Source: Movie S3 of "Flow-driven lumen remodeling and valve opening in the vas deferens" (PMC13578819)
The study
The authors image the mouse vas deferens, the duct that carries sperm away from the epididymis, in living animals and as isolated tissue. They use the adrenergic agonist phenylephrine (PE) as a timed stimulus and examine the duct wall, its lumen and the sperm-containing fluid inside.

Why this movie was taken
It is the ex vivo counterpart of the in vivo tests of PE. The preparation is a wild-type vas deferens removed from an adult male with the cauda epididymis still attached; the distal end of the duct is cut. For these assays 5 µL of 10 µM PE was applied uniformly to the tissue. Single panel, bright-field colour stereomicroscopy, no fluorescent marker. Structures are not labelled; the broad, lobed mass at left is presumably the cauda epididymis, with the duct running right to its cut end. The printed clock runs from -3 to 50 s (165 frames, roughly 0.3 s apart); 0 presumably marks PE addition. No scale bar is visible.

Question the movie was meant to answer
How, if at all, do the isolated duct and its contents change after PE is added, and when?

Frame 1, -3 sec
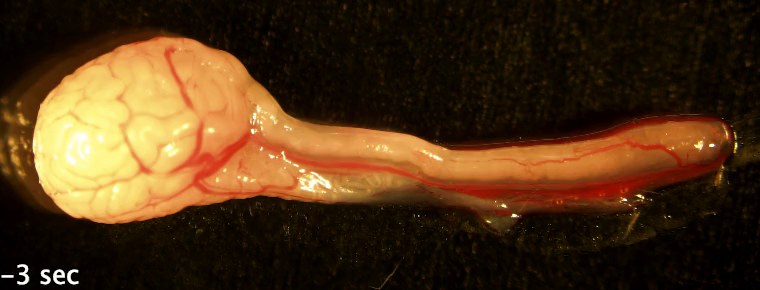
The mouse's sperm store and its outlet lie here as one isolated piece. The broad, lobed mass is presumably the cauda epididymis, where tightly folded loops of a single tubule hold mature sperm; their pale, opaque look fits tubules packed with sperm. The tubule continues into the vas deferens, a narrow lumen inside a thick smooth-muscle coat. In the animal, sympathetic nerves drive emission by releasing noradrenaline and ATP onto this muscle. Phenylephrine needs no nerve impulses: it is an α1-adrenoceptor agonist, and these receptors are known to raise cytosolic calcium and switch on myosin. In isolated mouse vas deferens, however, much of its effect was traced to noradrenaline that it releases from the severed nerve endings [PMC9546997]. With central input and blood flow removed, the experiment asks whether the tissue itself can respond and whether any response moves the luminal contents. Because the distal end is cut, expelled fluid would have a way out.

Three seconds before the presumed addition, the duct appears to be at rest. It lies long and gently curved, with a fairly even calibre and no obvious local constriction, and no sperm mass is evident outside its cut end. Blood remains in the surface vessels although they are no longer perfused. The opaque wall hides the lumen, so its filling cannot be judged, and a single frame cannot exclude slow spontaneous contractions.

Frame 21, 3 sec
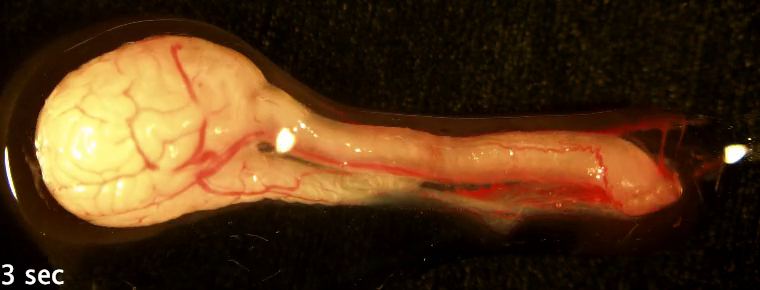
The duct muscle has begun to contract within about 1 to 2 s of PE reaching it. A pipette sweeps from the distal duct to the cauda in under a second, which confirms time 0 as the addition and puts the drug on the distal duct first. The duct held still through the three seconds beforehand, so a spontaneous contraction is less likely. The liquid first wets the tissue with little change in its shape. By 2 s the distal duct is pulling back and bending. By 3 s the distal half is roughly a sixth shorter and stouter, while the stretch from the cauda to mid-duct keeps its length, so the whole duct loses about a tenth. Surface vessels that were smooth are now zigzagged, as expected when the wall beneath them shortens, and red strands stretch where the tip has withdrawn from its attachments. Surface tension could have moved the tip, but would not readily crumple these vessels.

Shortening points to longitudinal muscle. This outer layer probably meets PE first, by diffusion, while the bend suggests uneven force around the wall. The cauda keeps its shape, and no sperm mass is evident at the cut end, so contraction precedes any visible expulsion.

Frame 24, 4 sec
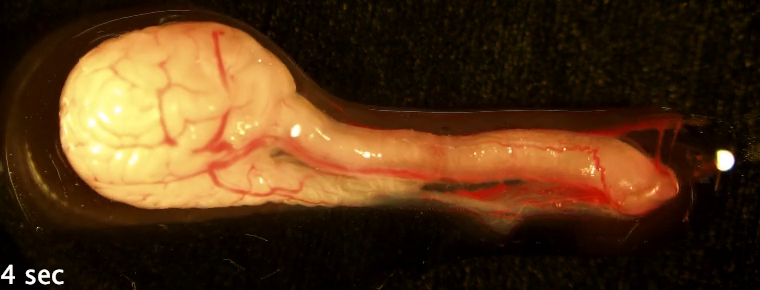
Contraction has now reached the proximal duct, and it is hauling the cauda toward the cut end. The cauda starts to move at about 3 s and then travels quickly while the distal tip barely shifts, probably because its stretched strands and the wet surface hold it. The vascular landmarks along the distal half draw together only a little more, whereas the stretch from the cauda to mid-duct, unchanged a second earlier, loses roughly 6% of its apparent length and curves more.

The cauda also turns as it travels and the notch at its junction with the duct deepens, as expected if tension acts off-centre on a mostly passive organ. Its tubule loops show no clear squeezing or emptying, although rotation could hide small changes.

Longitudinal muscle again explains this best. The pipette passed from distal to proximal in under a second, so drug arrival alone accounts poorly for a delay of one to two seconds. Uneven penetration, or which end was freer to move, could add to it, so the order does not establish a travelling wave. No sperm mass is evident at the cut end.

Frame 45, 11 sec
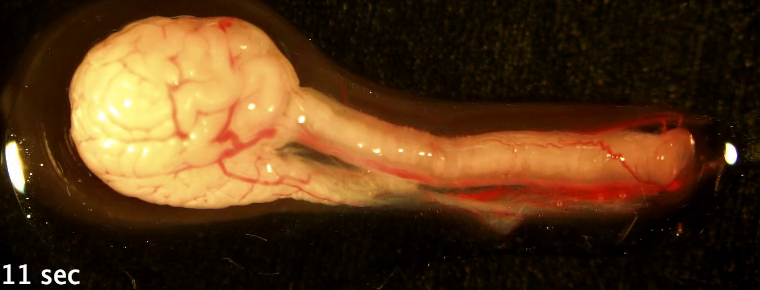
The duct muscle has moved from fast shortening into a held contraction. The cauda is drawn in only until about 5 to 6 s, then stops and gives back a little of that travel. Meanwhile the distal duct straightens: its bent tip swings back into line and outward by about a twentieth of the duct's length by about 8 s, and little moves after that. This rebound is probably force evening out around the wall as the drug reaches more muscle, although partial relaxation or a tug from the still-attached strands could contribute.

The vessel crossing the distal duct now runs more obliquely, and the cauda has rolled further, so the duct probably twists as it straightens. The surface vessels toward mid-duct remain kinked and closely spaced, showing that the wall there stays shortened. Sustained tone fits continued α1-receptor stimulation; in organ baths PE likewise gives this muscle a fast contraction followed by a maintained one [PMC9546997].

The middle and distal duct also turns paler while the cauda keeps its colour. Blood squeezed out of the contracting wall, or pale luminal fluid lying nearer the surface, could do this. Faint transverse banding on the distal duct could be wall folding or circular-muscle contraction, but no moving constriction is evident. No sperm mass has emerged, so strong shortening has not yet produced visible expulsion.

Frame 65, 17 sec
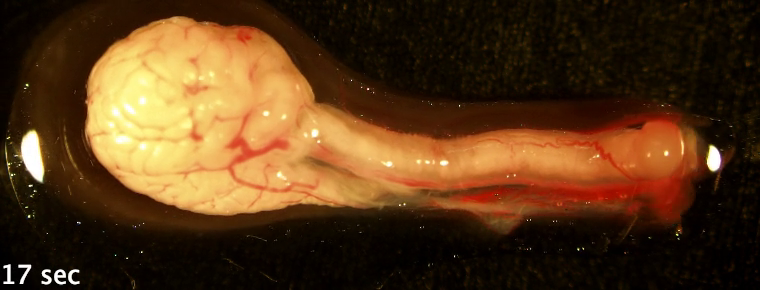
The duct muscle starts a second, slower round of shortening, and the cut end begins to change. Through about 14 s the cauda barely moves. It then advances toward the cut end at an increasing rate, while the tip draws in slightly, so the duct loses roughly another twentieth of its length and its distal surface vessels buckle more. The earlier plateau was therefore a pause in movement. Deeper drug penetration or slower recruitment of muscle could explain the renewed force. The duct kept turning paler through the pause, most clearly in its proximal and middle parts, so contents may have been shifting or blood leaving the wall before shortening resumed.

From 14 s the tip rounds into a smooth, swollen cap, probably as pressure pushes soft mucosa or luminal fluid against the opening, although the contracting wall could also bunch there. By 17 s a faint pale haze lies just beyond it, possibly the first expelled fluid, but not yet identifiable as sperm. Blood spreads separately beside the tip, probably squeezed from cut vessels, whose own muscle may also respond to PE.

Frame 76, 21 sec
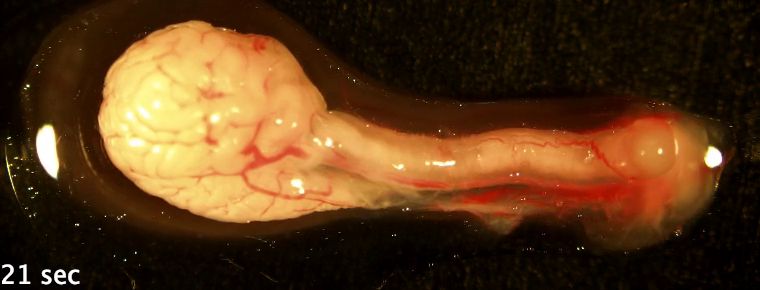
The duct now appears to be expelling its contents through the cut end while its muscle keeps shortening. The faint haze seen at 17 s grows steadily into a pale, turbid cloud that fans out beyond the tip and along one side of it by 21 s. This continued growth strengthens the case that the haze was the start of luminal outflow. The paleness and turbidity fit sperm-rich fluid, although single sperm cannot be resolved and fluid from cut tissue could contribute. Blood is carried into the cloud and veils the tip, so the two outflows are no longer separate.

The cauda is drawn further toward the tip, which itself retracts slightly, and the duct loses roughly another twentieth of its length. Shortening alone need not empty a tube, so circular muscle is probably narrowing the lumen too, though no travelling constriction is visible. The cauda moves without obvious shrinkage, so the expelled material probably came mainly from the duct's own lumen.

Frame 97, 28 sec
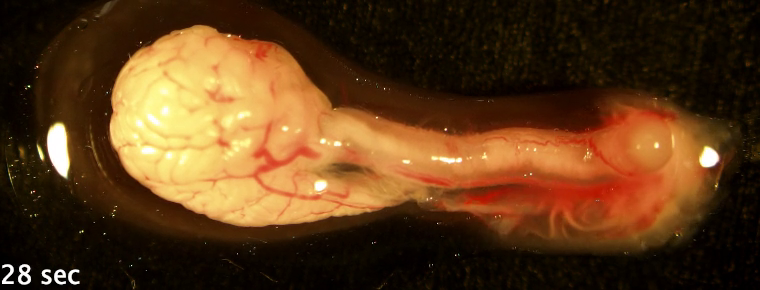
The duct keeps expelling fluid as its shortening levels off. The cauda's advance toward the cut end is quickest up to about 23 s and then slows to a creep, while the tip barely retracts, so the duct loses only another 2 to 3% of its length. The turbid cloud nevertheless keeps growing. Between about 24 and 28 s, pale strands curl through it and back along the duct, and haze also appears on the other side of the tip.

Because outflow continues with little further shortening, circumferential squeezing probably sustains it, though the wall shows no clear narrowing and momentum in the film could carry material already released. The strands stay distinct beside the blood, as expected for dense, sperm-rich fluid that mixes slowly. Their curling probably reflects outflow turning at the edge of the liquid film rather than sperm swimming. The rounded cap persists, and the cauda still shows no obvious emptying.

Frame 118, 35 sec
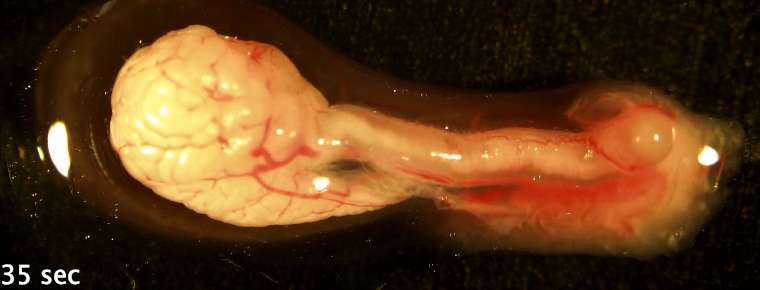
The duct muscle is now holding its contraction while the outflow appears to weaken. The cauda, the kinked surface vessels and the rounded cap all keep nearly the same positions, so the wall neither shortens measurably nor relaxes. This second hold fits continued α1-receptor stimulation, and the muscle may be near its shortening limit or balanced by the load of the tissue.

The turbid fluid still spreads. A pale strand curls out around one side of the tip and extends back along the duct, quickly until about 31 s and then more slowly. On the other side, the distinct strands shorten and blur into a more even haze mixed with blood. Slowing flow and blurring suggest that expulsion is tapering and earlier material is dispersing, although a slow leak driven by sustained circular tone would look similar. The cauda shows no visible emptying, so there is still no sign that it is refilling the duct.

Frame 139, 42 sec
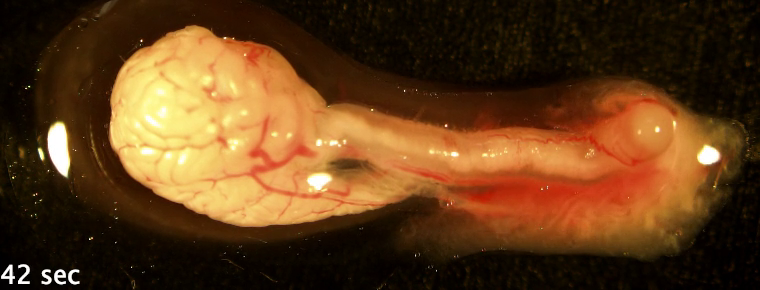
The duct muscle holds its shortening, but fluid around the cut end is still being renewed or stirred. The cauda and the lengthwise position of the rounded cap barely change. The tip instead swings slowly sideways, by a fraction of the duct's width. Slightly uneven tone around the wall could do this, although the spreading liquid might also push a tip that is free to move.

On the side it swings toward, the loop of pale fluid that enclosed a clear pocket fills in. From about 37 s a fresh turbid tongue curls past the cap, with blood spreading back along the duct. On the opposite side, fine strands sharpen again and haze creeps further toward the cauda. My earlier reading of tapering outflow is therefore less secure: a slow leak driven by sustained circular tone fits, but tip movement and currents stirring released fluid could produce the same pattern. The cauda shows no visible emptying.

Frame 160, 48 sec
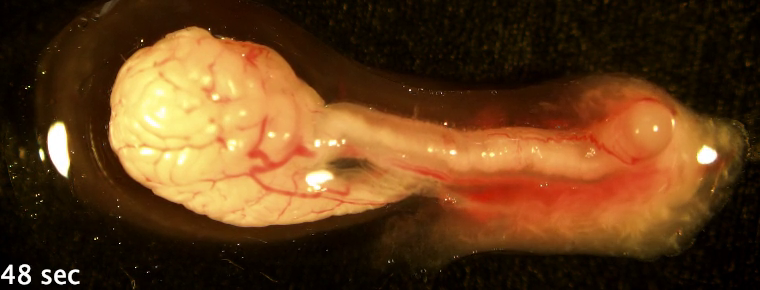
The duct muscle keeps nearly all its contraction through 48 s, while the released fluid spreads and mixes slowly. Surface landmarks have drifted apart by only about 2% since 28 s, so any relaxation is slight. The surface vessels stay kinked, and the faint transverse folds on the duct stay in place rather than travelling. This looks like steady tone, not peristalsis, and fits α1-receptors that remain occupied.

The tip's sideways swing has nearly stopped, yet the haze still creeps toward the cauda, and blood beside the duct blurs outward into it. Tip movement alone is therefore a poorer explanation for the continuing spread. Residual currents and mixing could account for it, as could a small leak from the lumen, but no distinct new jet appears at the cut end.

The mid-duct is again turning slightly paler, toward the cauda's colour. Sperm-rich fluid entering its lumen would do this, but so would a blanching wall or overlying haze. The cauda's visible face has become a few percent narrower since 28 s, which slight rolling could explain, so a small transfer from it can be neither shown nor excluded.

The isolated tissue has thus shortened and apparently expelled turbid fluid without central nervous input. The fluid's sperm content remains an inference.

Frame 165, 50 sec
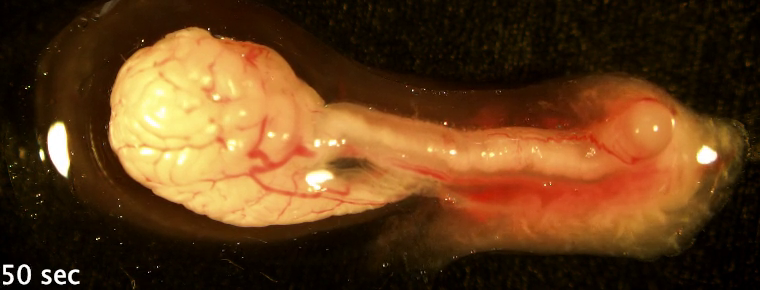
The duct muscle is still contracted when the recording ends, and the system does not visibly change between 48 and 50 s. The cauda, the kinked vessels and the tip keep their positions, and the blood and turbid fluid beside the duct shift too little to show new outflow. Fast expulsion has therefore stopped or fallen below what this view can detect, while wall tone persists. Holding tone costs smooth muscle little energy, because slowly cycling myosin can maintain force, but the movie ends too early to show when this duct would relax.

The rounded cap stays smooth and sharply outlined while the fluid around it has mixed. That argues against loose luminal fluid but leaves everted mucosa, bunched wall or a cohesive plug of sperm-rich fluid. The plug is a serious rival: in the study's Pih1d3-knockout preparation, a dense pale column comes out of the cut end and keeps its shape. Without a vehicle-only drop in this movie, the timing links the response to PE but cannot by itself prove α1-receptor dependence.

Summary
The vas deferens is a muscular tube. α1-adrenoceptor activation is known to raise calcium in its smooth muscle and drive contraction. Phenylephrine (PE) can trigger this without nerve impulses, though in isolated mouse vas deferens much of its effect was traced to noradrenaline released from nerve endings [PMC9546997]. Here, the isolated duct was still before time 0, when a pipette swept PE along it from distal to proximal. Within about 2 s its distal part bent and pulled back; by 3–6 s the shortening had reached the proximal duct and was hauling the cauda toward the cut end, and surface vessels were crumpled. Shortening paused until about 14 s, while the bent tip straightened and the duct turned paler, then resumed, fastest up to about 23 s. By the end the duct had lost roughly a quarter of its length. A smooth cap formed at the cut end from 14 s. Turbid fluid appeared beyond it at about 17 s, was a clear cloud by 21 s, and kept spreading with blood, ever more slowly, to about 48 s. Longitudinal muscle best explains the shortening, and circular muscle probably drove the outflow, although no narrowing was clearly resolved. From 28 s to 50 s the duct gave back only about 2% of its length. The cauda moved and rolled; its visible face became a few percent narrower, too little to tell emptying from rolling.

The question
This movie answers partly. The duct's response and its timing are clear: the -3 s frame shows it long and at rest, the 11 s frame shows it shorter with kinked vessels, and the 21 s frame shows it shorter still with turbid fluid at the cut end. The 42 and 50 s frames show more dispersed fluid and sustained contraction. The isolated tissue therefore contracts without central input and apparently expels its contents some 15 s after contraction begins. A dense pale column also leaves the cut end in the study's Pih1d3-knockout preparation, which supports outflow of luminal contents. The movie does not show movement inside the lumen, identify sperm, or separate luminal fluid fully from blood and cut tissue. It also lacks vehicle and α1-antagonist controls.

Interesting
Shortening came in two phases, with a pause at about 6–14 s. PE may reach deeper muscle later, or calcium release may be followed by slower calcium entry. The pause is clear; its cause is a guess. PE perfused through the lumen, or L-type channel block, with calcium imaging, would help separate these.

Visible outflow lagged shortening by about 15 s, and the duct turned paler during that lag. Circular muscle may engage later, or contents may need time or pressure to pass the cut end. I am fairly sure of the lag, though thin early outflow could be missed; the paling could be luminal fluid or blood leaving the wall. Cross-sectional imaging (OCT) of labelled sperm with simultaneous length and pressure recording would test this.

The rounded cap stayed sharp while the surrounding fluid mixed, suggesting everted mucosa, bunched wall or a cohesive sperm plug rather than loose fluid. I cannot choose among these. If mucosa everts, cutting may alter the outflow. Histology of tissue fixed at 20 s, or a cannulated end, would show whether it does.

